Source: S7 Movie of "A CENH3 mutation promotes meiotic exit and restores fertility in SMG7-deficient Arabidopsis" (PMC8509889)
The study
The authors work with Arabidopsis thaliana plants carrying a mutation at a splice donor site of the gene for CENH3, the histone H3 variant found at centromeres, and examine meiosis, mitosis and plant growth in them.

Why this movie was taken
It is one of a set of live recordings of mitosis in root tips of wild-type and mutant plants, with and without oryzalin, a herbicide that disrupts microtubule polymerization. This one is the mutant with oryzalin (1.5 µM in the results; the methods say a 2 µM solution was added 10 min before imaging). The caption calls the mutant cenh3-2; the main text calls it cenh3-4. The chromatin marker HTA10:RFP is shown in grey, in a single panel. Confocal microscope, 40x objective, 1 frame per min; the printed clock (h:min:s) runs from 0:00:00 to 0:59:00. The printed scale bar reads 7 µm in the first frame and 8 µm in the last.

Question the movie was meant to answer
How does the chromatin of cells in this root behave over time in the presence of oryzalin, and which stages of mitosis, if any, can be seen?

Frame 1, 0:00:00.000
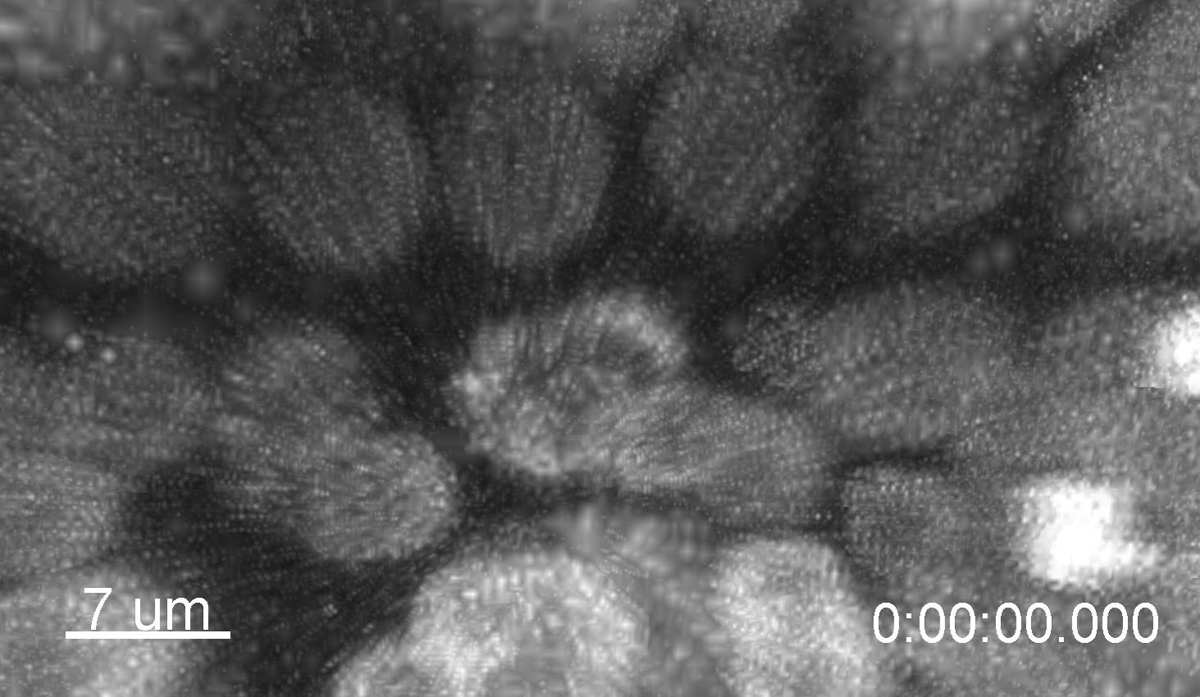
These are root-tip cells of the *cenh3* splice-site mutant, seen only through their chromatin, because HTA10:RFP is a tagged histone H2A built into nucleosomes. In a normal division, chromatin condenses, the nuclear envelope breaks down, and spindle microtubules attach to kinetochores assembled on CENH3 nucleosomes. The chromosomes then align, and the sister chromatids separate once the spindle checkpoint is satisfied. Oryzalin binds plant tubulin and blocks polymerization, so cells that enter mitosis may be unable to align or separate their chromosomes and may stall. The experiment asks how cells with a compromised centromeric histone cope with that added stress; microtubules and centromeres themselves are unlabelled.

Most cells are in interphase at the start: their chromatin fills rounded or oval nuclei, roughly 7 µm across, fairly evenly. The fine striping within them is probably from image processing, so I would not read it as chromosomes. One central nucleus has patchier chromatin with brighter margins around a darker region, possibly the nucleolus, and may be in early prophase, though overlap with its neighbour makes this uncertain. Two very bright, compact masses to one side could be condensed mitotic chromosomes, the shrunken chromatin of dying cells, or simply strongly labelled nuclei; similar saturated bodies are common in the companion recordings with and without oryzalin, and the saturation hides any chromosome arms. No metaphase plate or separating anaphase pair is recognizable yet.

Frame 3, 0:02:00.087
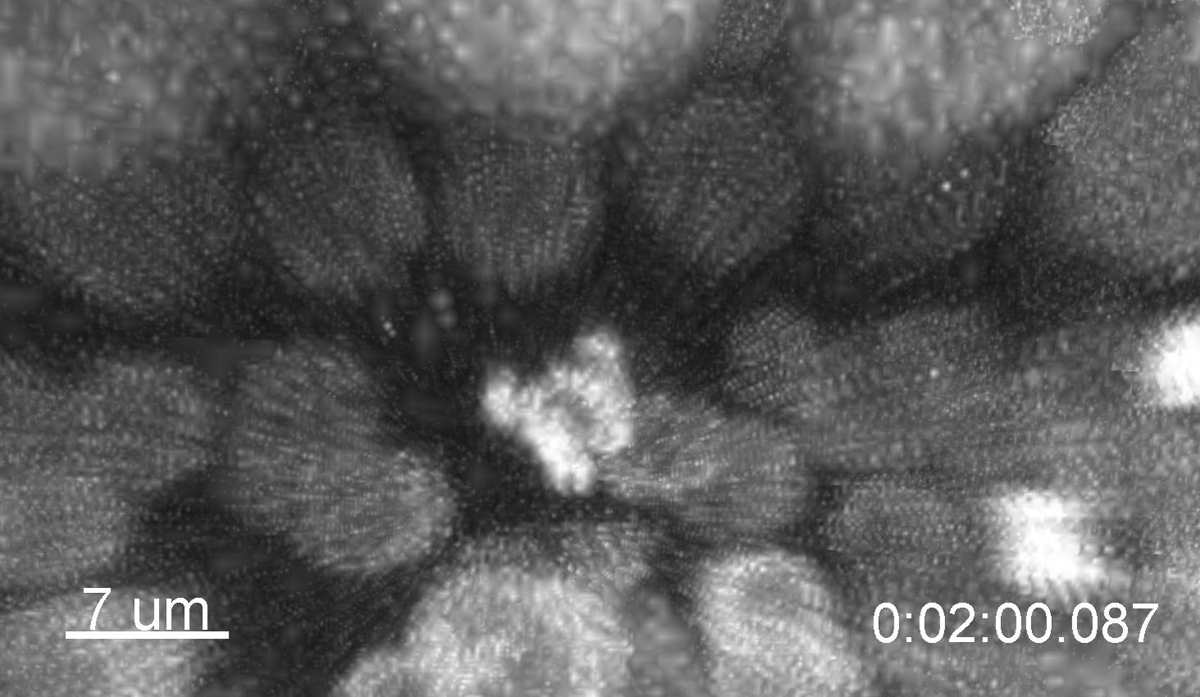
The central cell has entered mitosis, which confirms the tentative early-prophase reading. Within the first minute its HTA10:RFP chromatin condensed into bright clumps around the edge of a still-rounded nucleus about 8 µm wide, with a darker interior, as in late prophase. A minute later that outline is gone, and the chromosomes have drawn into a smaller, brighter, angular cluster with blunt projections and a small hollow. The envelope, though unlabelled, probably broke down between these two time points, making this prometaphase. Adjacent nuclei keep their size and texture, so a focus shift alone does not explain the change.

Oryzalin evidently does not stop condensation, which is driven by mitotic kinases and condensin rather than microtubules. The inward gathering could reflect residual microtubules pulling on kinetochores, or chromosomes clumping without a spindle. Whether they align will help to separate these. The two very bright masses hold their compact form and remain unresolved.

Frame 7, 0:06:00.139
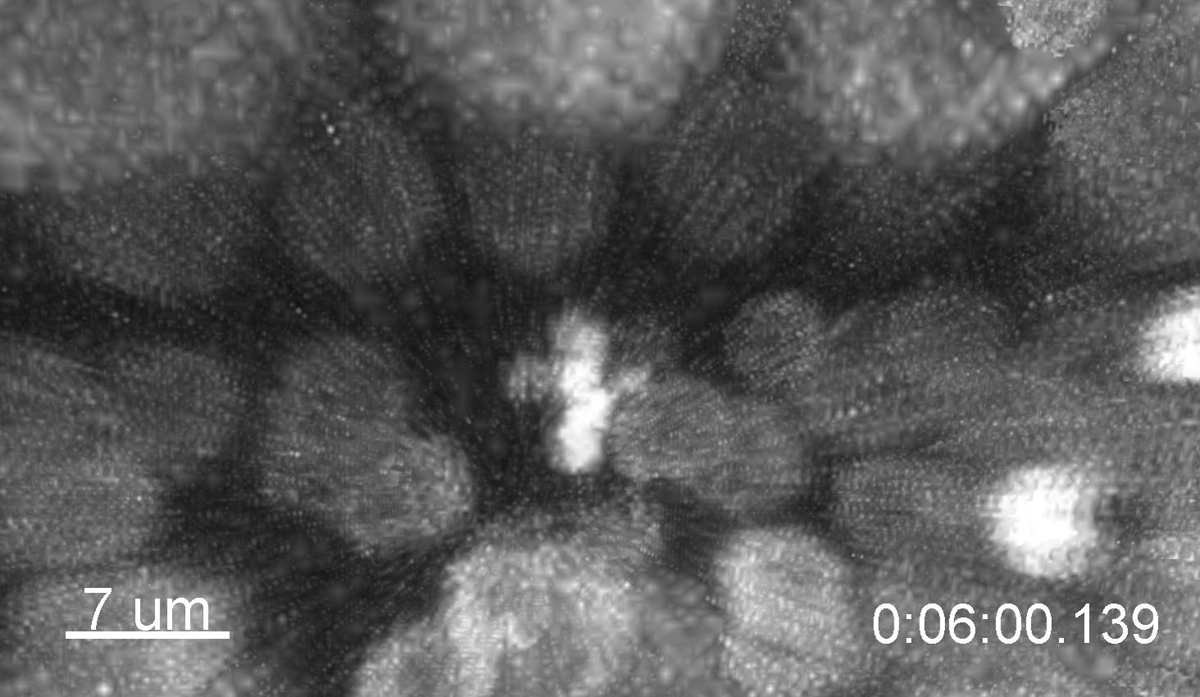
The central cell is congressing its chromosomes, moving from prometaphase toward metaphase. By 4 min most of the HTA10:RFP chromatin has left the open cluster for a dense bar, while a small clump, probably one or a few chromosomes, stays about 4 µm to one side and another arm trails from the bar. By 6 min the bar is straighter, roughly 7 µm long and 2 µm wide, and the outlying clump appears to have moved in to touch it, though its dimmer signal suggests it lies partly out of focus. A small projection remains on the opposite side.

Such ordered alignment is hard to explain by clumping alone, so it favours some functional spindle microtubules and kinetochores surviving at this dose of oryzalin. The late clump may reflect slow attachment, from depleted microtubules, reduced CENH3 or both, but stragglers also occur in normal prometaphase. Sister chromatids have not visibly separated. The two very bright masses stay compact without dividing.

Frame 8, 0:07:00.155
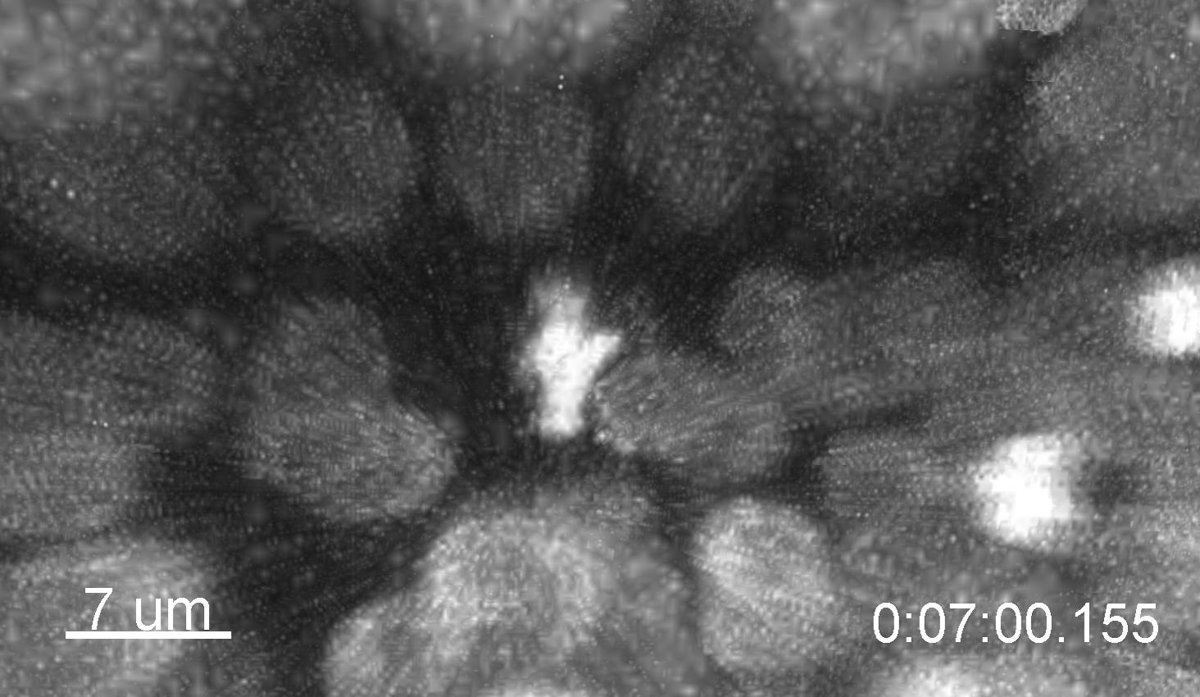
The straggling chromosomes have joined the plate, so the central cell is close to full alignment but has not finished it. The small clump that touched one side of the bar at 6 min is no longer separate. Only a slight bulge remains there, and the middle of the bar has thickened, so the clump was probably pulled in rather than lost from focus. The plate is still about 7 µm long.

On the opposite face, the projection is now thicker and brighter, standing about 1.5 µm out from the plate. It could be a chromosome still adjusting its attachment, a long arm lying off the plate, or part of the plate tilting into focus.

Collecting a late chromosome within about a minute strengthens the case that some kinetochore-microtubule pulling persists in oryzalin. The sister chromatids remain together, as expected if the spindle checkpoint still awaits complete attachment, though the checkpoint is not reported here. The neighbouring nuclei stay in interphase.

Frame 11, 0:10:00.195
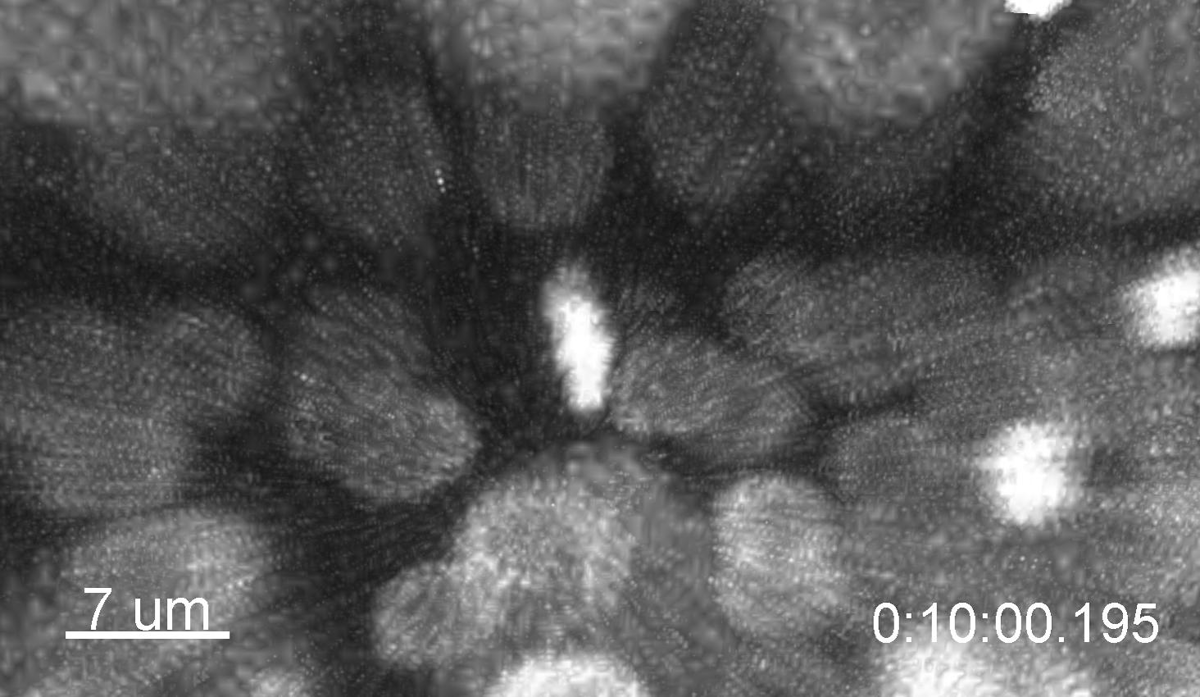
The central cell has reached metaphase. By 8 min the projection that stood off one face of the plate and the bulge on the other had gone, leaving a smooth, compact bar of HTA10:RFP chromatin about 6.5 µm long and 2 µm wide. The late chromosomes or arms were probably drawn into line, about six minutes after the inferred envelope breakdown. The plate then holds this form through 10 min, with no gap opening between sister chromatids.

Between 8 and 10 min the plate tilts gradually, by about 10 degrees in all, while adjacent nuclei mainly shift position without a matching turn. The spindle may be reorienting within the cell, though a small tilt of the plate relative to the focal plane could look similar. Such turning need not be abnormal, because a wild-type metaphase plate in a companion oryzalin recording swings further and still reaches anaphase.

A complete, stable plate means enough microtubules and CENH3-based kinetochores remain for full alignment. Two minutes at metaphase is too short to call an arrest, so anaphase timing is the next test. The two bright masses remain compact and undivided.

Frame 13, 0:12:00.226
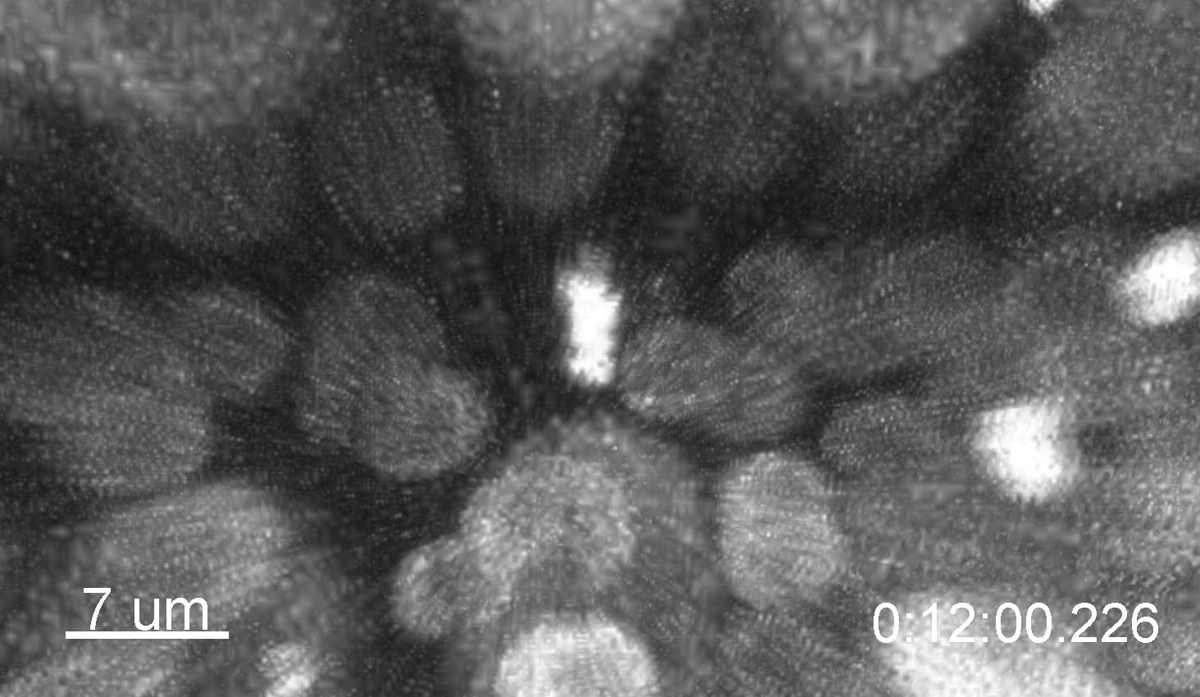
The central cell is still in metaphase, about four minutes after its plate became compact, and no gap has opened between sister chromatids. The plate is not static, though. At 11 min a blunt shoulder of HTA10:RFP chromatin stands roughly 1 µm off one face, with a notch beside it, and by 12 min it is gone. A chromosome or long arm may have shifted off the plate and been drawn back, as expected if kinetochores are still being pulled both ways, but a brief change in the optical section through the plate could look the same.

By 12 min the plate is nearly upright again, so the earlier tilt was not a lasting reorientation. It also looks shorter, about 5 to 6 µm, and slightly thicker, with one end dimmer. Because surrounding nuclei also shift and change sharpness, I would not read this as anaphase onset. Alignment persists in oryzalin, but this is still too brief to call an arrest. The two bright masses remain undivided.

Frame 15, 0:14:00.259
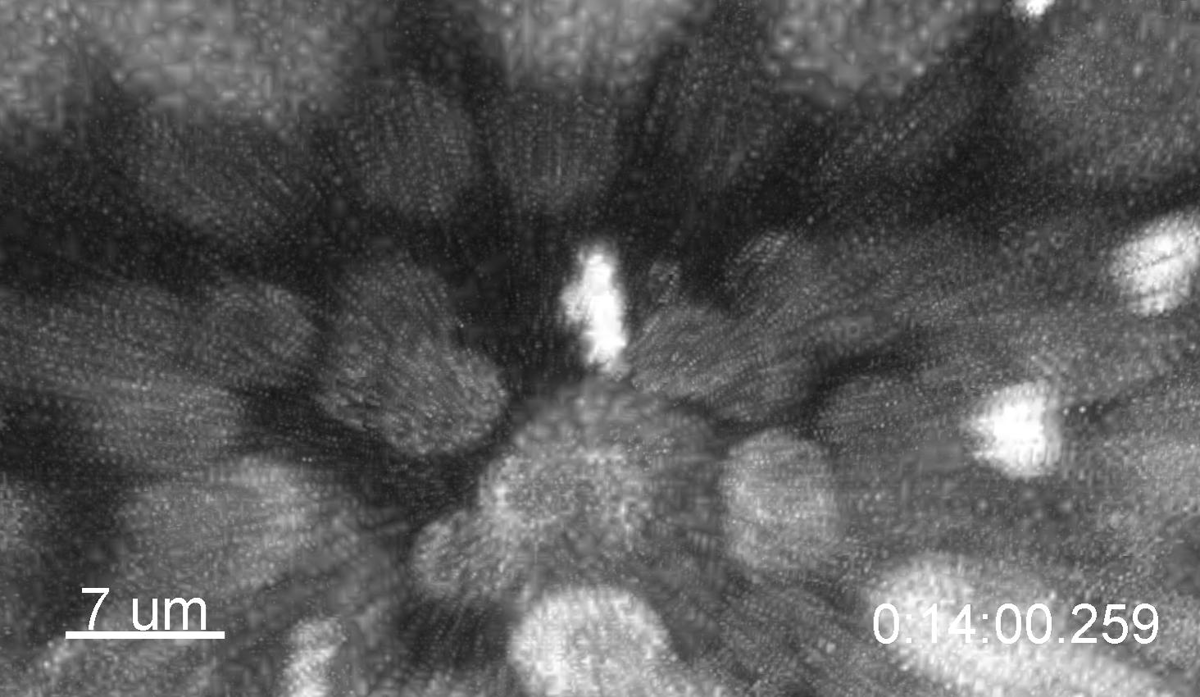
The central cell remains in metaphase, about six minutes after its plate first became compact and roughly 12 after the inferred envelope breakdown. Its sister chromatids show no continuous gap, but the plate is less tidy. By 13 min it tilts again by 10 to 15 degrees with stepped sides, and by 14 min a shoulder of HTA10:RFP chromatin stands almost 1 µm off one face while the end nearest the large nucleus tapers.

A similar shoulder came and went earlier, so this is probably another chromosome or arm shifting under unbalanced kinetochore pulls, rather than anaphase onset. Weakened microtubules or scarce CENH3 could make alignment harder to hold, but neighbouring nuclei also shift, so a changed optical section remains possible. The lack of separation is not yet a delay: an untreated wild-type cell in the companion recordings takes about 11 minutes from breakdown to anaphase, and an untreated mutant cell about 16.

Of the two very bright masses, one now shows a faint internal dark line and the other a notch. Neither has split, and both remain unresolved.

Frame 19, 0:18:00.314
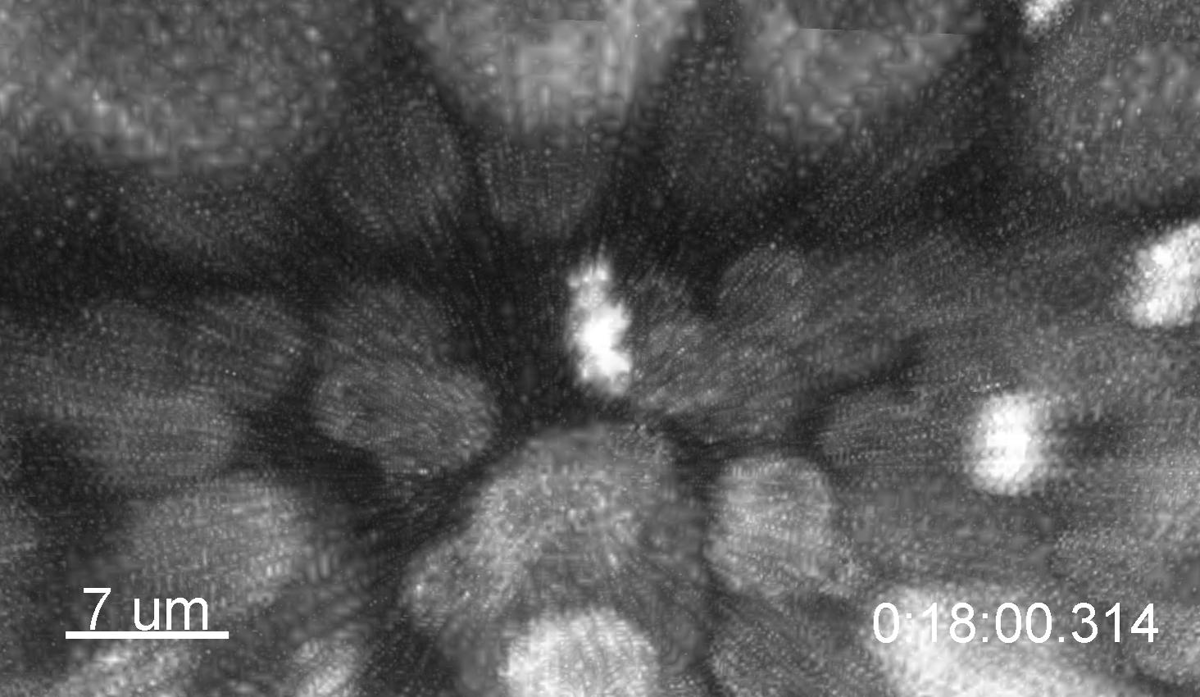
The central cell still holds its sister chromatids together at metaphase, ten minutes after the plate first became compact and about 16 after the inferred envelope breakdown. Alignment keeps loosening and recovering. At 15 min the shoulder seen a minute earlier is gone and the chromatin forms a smooth, tilted bar. By 16 min the plate has spread to about 3 µm across, with a blunt projection on one face and a notch below it. It then narrows again, leaving a lumpy bar about 6 µm long at 18 min.

This repeated loss and recovery probably reflects chromosomes or arms shifting under weak or uneven kinetochore pulls, though small focus changes may contribute. In the companion recordings, single cells reach anaphase about 11 minutes after breakdown in untreated wild type, 14 in wild type with oryzalin and 16 in the untreated mutant, whose plate is also uneven. This cell has therefore outlasted both wild-type cells but only matched the untreated mutant, so any delay so far could come from the CENH3 defect alone. The two bright masses remain undivided.

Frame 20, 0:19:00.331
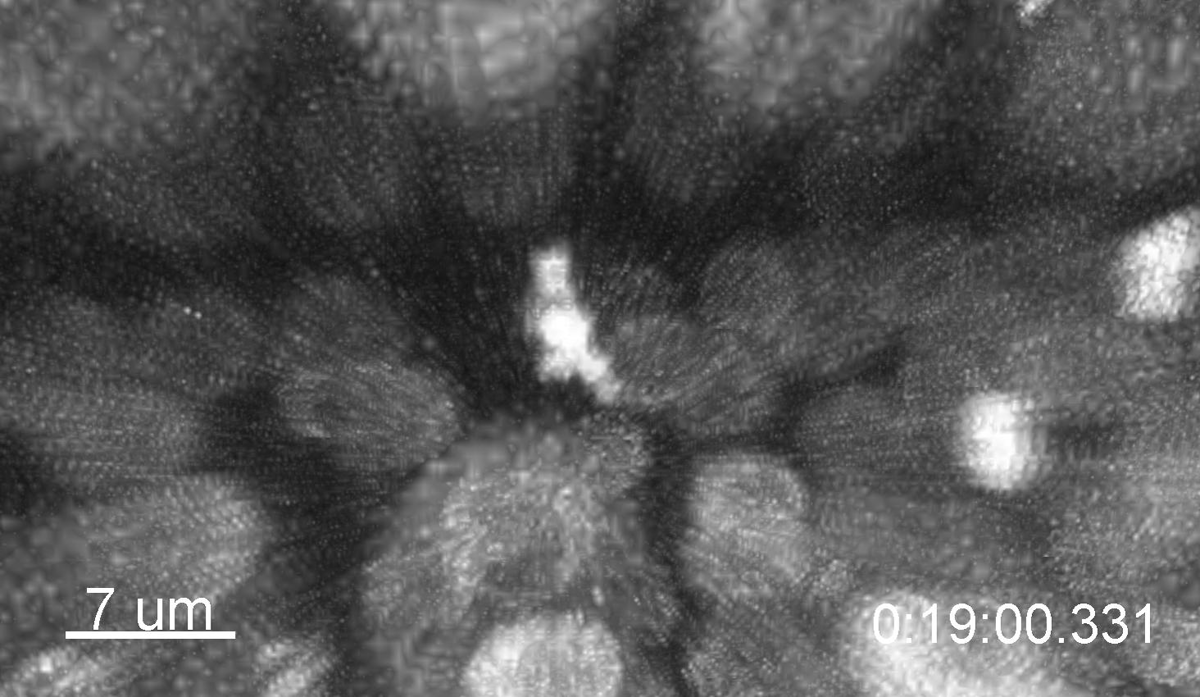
The central cell's metaphase plate has become more disordered, 11 minutes after it first became compact. Its HTA10:RFP chromatin now stretches about 7 µm, with a narrowed upper end, a thick middle, and a lower end that forks into a blunt lobe and a thinner tail reaching about 2 µm obliquely toward the neighbouring nuclei. The tail is probably a chromosome or long arms slipping out of line as kinetochore pulls become unbalanced, a larger distortion than the earlier shoulders.

The fork could also be sister chromatids starting to part at one end, but no gap runs along the plate and no two matching masses are moving apart, so I would not call anaphase yet. The cell's sideways displacement is shared by its neighbours and is tissue drift; the large nucleus below also changes texture and sharpness, so a new optical section may expose part of the tail. Whether the tail is drawn back, as earlier projections were, will show if alignment can still recover. The two bright masses remain undivided.

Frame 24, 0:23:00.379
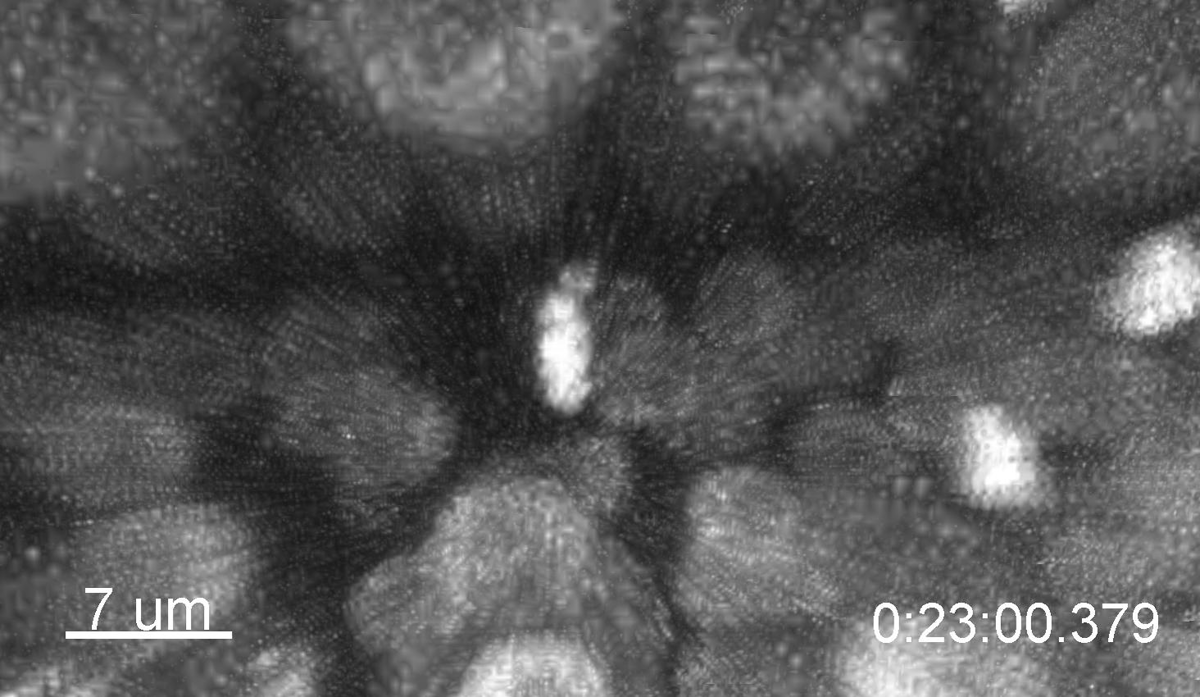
The central cell has recovered its metaphase alignment, still without anaphase, 15 minutes after the plate first became compact and about 21 after the inferred envelope breakdown. The oblique tail is gone by 20 min. The HTA10:RFP chromatin then thickens to nearly 3 µm, with a ragged lobe on one face at 22 min, before tightening into a bar about 5.5 µm long and 2.3 µm wide at 23 min. This recovery makes the earlier fork unlikely to have been sister chromatids starting to part.

A dim knob, about 1 µm across, now sits slightly offset at one end of the plate. It could be a chromosome slipping outward at the rim, or the plate's edge leaving focus, since the large nucleus nearby is also changing outline.

Repeated recovery suggests that kinetochore pulling persists but cannot hold every chromosome steadily. The hold is now longer than in all three companion cells, including the untreated mutant at about 16 minutes. With one cell per condition, that hints that oryzalin and low CENH3 together prolong metaphase, and it fits a checkpoint delay without proving one. The two bright masses change slightly in shape without dividing.

